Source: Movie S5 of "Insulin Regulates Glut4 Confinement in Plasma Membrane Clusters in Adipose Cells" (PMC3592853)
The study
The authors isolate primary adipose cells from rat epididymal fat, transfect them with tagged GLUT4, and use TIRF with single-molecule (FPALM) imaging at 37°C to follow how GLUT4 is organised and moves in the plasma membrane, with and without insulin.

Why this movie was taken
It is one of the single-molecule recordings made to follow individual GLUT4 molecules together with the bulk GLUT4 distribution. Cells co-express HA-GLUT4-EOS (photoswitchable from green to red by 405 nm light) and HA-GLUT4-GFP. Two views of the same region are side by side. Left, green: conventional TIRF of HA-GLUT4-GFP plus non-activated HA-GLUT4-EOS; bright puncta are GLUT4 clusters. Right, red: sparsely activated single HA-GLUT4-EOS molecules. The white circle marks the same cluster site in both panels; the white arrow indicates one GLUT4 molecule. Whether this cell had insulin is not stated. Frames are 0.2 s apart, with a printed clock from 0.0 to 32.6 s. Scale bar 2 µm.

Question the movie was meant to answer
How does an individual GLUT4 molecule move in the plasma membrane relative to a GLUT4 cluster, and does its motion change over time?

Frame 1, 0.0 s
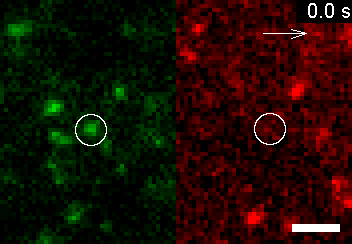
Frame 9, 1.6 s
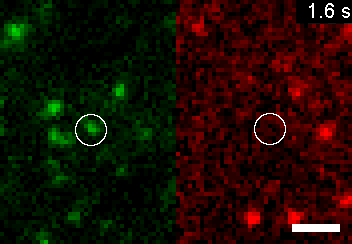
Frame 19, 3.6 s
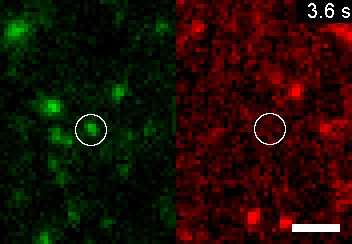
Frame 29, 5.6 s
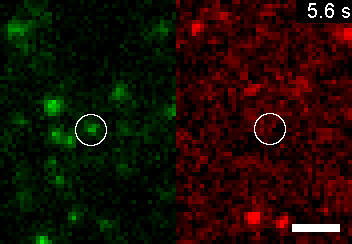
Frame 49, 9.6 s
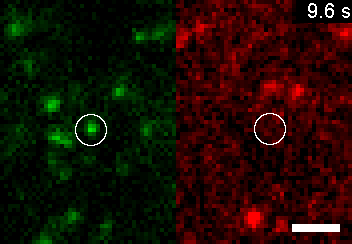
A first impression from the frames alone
Two of the brightest bulk clusters show no clear activated molecule for about 30 s. Seen: in the frames shown, these clusters are as bright as or brighter than the circled one, yet no compact activated spot sits on them until the last second. Activated signal does persist at another cluster farther toward the same side of the field, so that side is illuminated. Inference: these clusters may exchange little with the mobile pool, may be vesicles lying just under the membrane, or may be rich in GFP-GLUT4 and poor in convertible EOS. The notes did not raise this contrast. With sparse activation, chance is a real alternative.

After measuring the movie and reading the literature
Two bright GLUT4 clusters that stayed unlabelled
In one cell, the two brightest glucose-transporter clusters showed no single-molecule signal for about half a minute, which random sparse labelling can plausibly explain but this short movie cannot prove.

What cannot be settled comes first: whether A and B are surface clusters, and whether more activation would label them, needs anti-HA per cluster or more pulses on this cell. Neither can be done from these files.

What is seen, in one movie of one cell: A and B, the two brightest of 12 measured clusters on average, carry no red signal above bare membrane through frame 157. This holds at 15 of 15 detection settings, with the window moved by a pixel and with A followed as it drifts. The same measure finds signal at 8 other clusters. A stays silent to the end; B shows signal from frame 161.

What is inferred: chance under sparse activation is the leading cause. For their dwell-time assay the authors switched on about one EOS per cluster, which would leave 37% empty; I count 4 of 12 at the standard setting. Silence is not permanent: 4 of 7 clusters silent at the start, B among them, gained signal later. Silent clusters also occur in Movie S1 (12 of 64, 2 of the 21 brightest, as a brightness-scaled model expects) and Movie S6 (3 of 10 at or below background).

Several numbers pull the other way. In S1 silent clusters are dimmer than labelled ones (p = 0.024), so bright clusters should be silent less often than 37%. Scaling with brightness in this movie, the named pair has probability 0.014, although it was picked after the fact; at least two of the five brightest is 0.17. Using the gain rate of the other initially silent clusters, both staying silent is 0.14. At the loosest detection setting A and B can be the only silent clusters. Those gains also look faster than the published association rate suggests, so I no longer use slow exchange as support. None of these excludes chance, and none proves it.

A is the one candidate for something else. It moved about 170 nm and lost some green, and TIRF photoconversion is reported to be much weaker 100 nm below the membrane. It could be a tethered vesicle, but two dimmer red-positive clusters moved about 130 nm. GFP-rich and low-exchange clusters are untested.

The nearest paper is the source itself. Fig 4a shows both clusters without red, with no comment. All its figures and supplementary figures were opened and none plots activation per cluster. Its shape analysis selects clusters by EOS residence, so silent ones are left out. What is left as new is a count in one cell, of low interest.

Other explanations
1. Sub-surface tethered vesicle, A only (about 17%). For: 1 of 2 silent bright clusters (A) shifted about 170 nm around frames 111-117, with summed green 1053 to 825, while B shifted 34 and the circled cluster 46 nm; the authors report TIRF photoconversion more than 12-fold lower at 100 nm depth. Against: 2 dimmer clusters carrying red shift 132 and 136 nm. No depth or surface test is possible. Does not explain B if the late signal is a molecule captured there, which is not proven.
2. GFP-rich, EOS-poor clusters (about 6%): untested; green mixes the two probes.
3. Low-exchange clusters (about 4%): untested; B gains signal at frame 161, A does not.
4. Uneven light, misregistration or missed detection as sole cause (about 3%): window shifts and 15 of 15 settings give the same result. Red background near A/B is 41, same as the bottom area with the brightest red spot, but the right side is 57, so illumination is not perfectly even.
GFP bleed-through as the source of red spots elsewhere is argued against by these two clusters (inference).

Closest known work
PMC3592853 (source, opened): nearest. Same movie, sparse activation, weak activation below the membrane, Fig 4a showing the two clusters. Left as new: only the per-cluster count of silence in this movie.
PMC10600063 (review, passages opened): stationary clusters versus diffusing monomers; the passages returned contain nothing on silent clusters.
PMC9272592 and PMC9708847 (openings only): GLUT4 dispersal.
PMC3427691 (Stenkula 2010): tried, not in the open collection, so not checked.

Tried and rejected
Misregistration, A's drift and detection threshold as causes. Local illumination gap (partly: right side is brighter). Green predicting red: Spearman 0.0 in S5 (n = 9), 0.03 in S6 (n = 10), 0.37 in S1 (n = 64, p = 0.003). S5 silent versus labelled green, permutation p = 0.44, too few clusters to exclude an effect. Activation step in S5: mean red stays 48-55. Dropped: slow exchange as support, and the flat-rate 0.61 as the main argument.

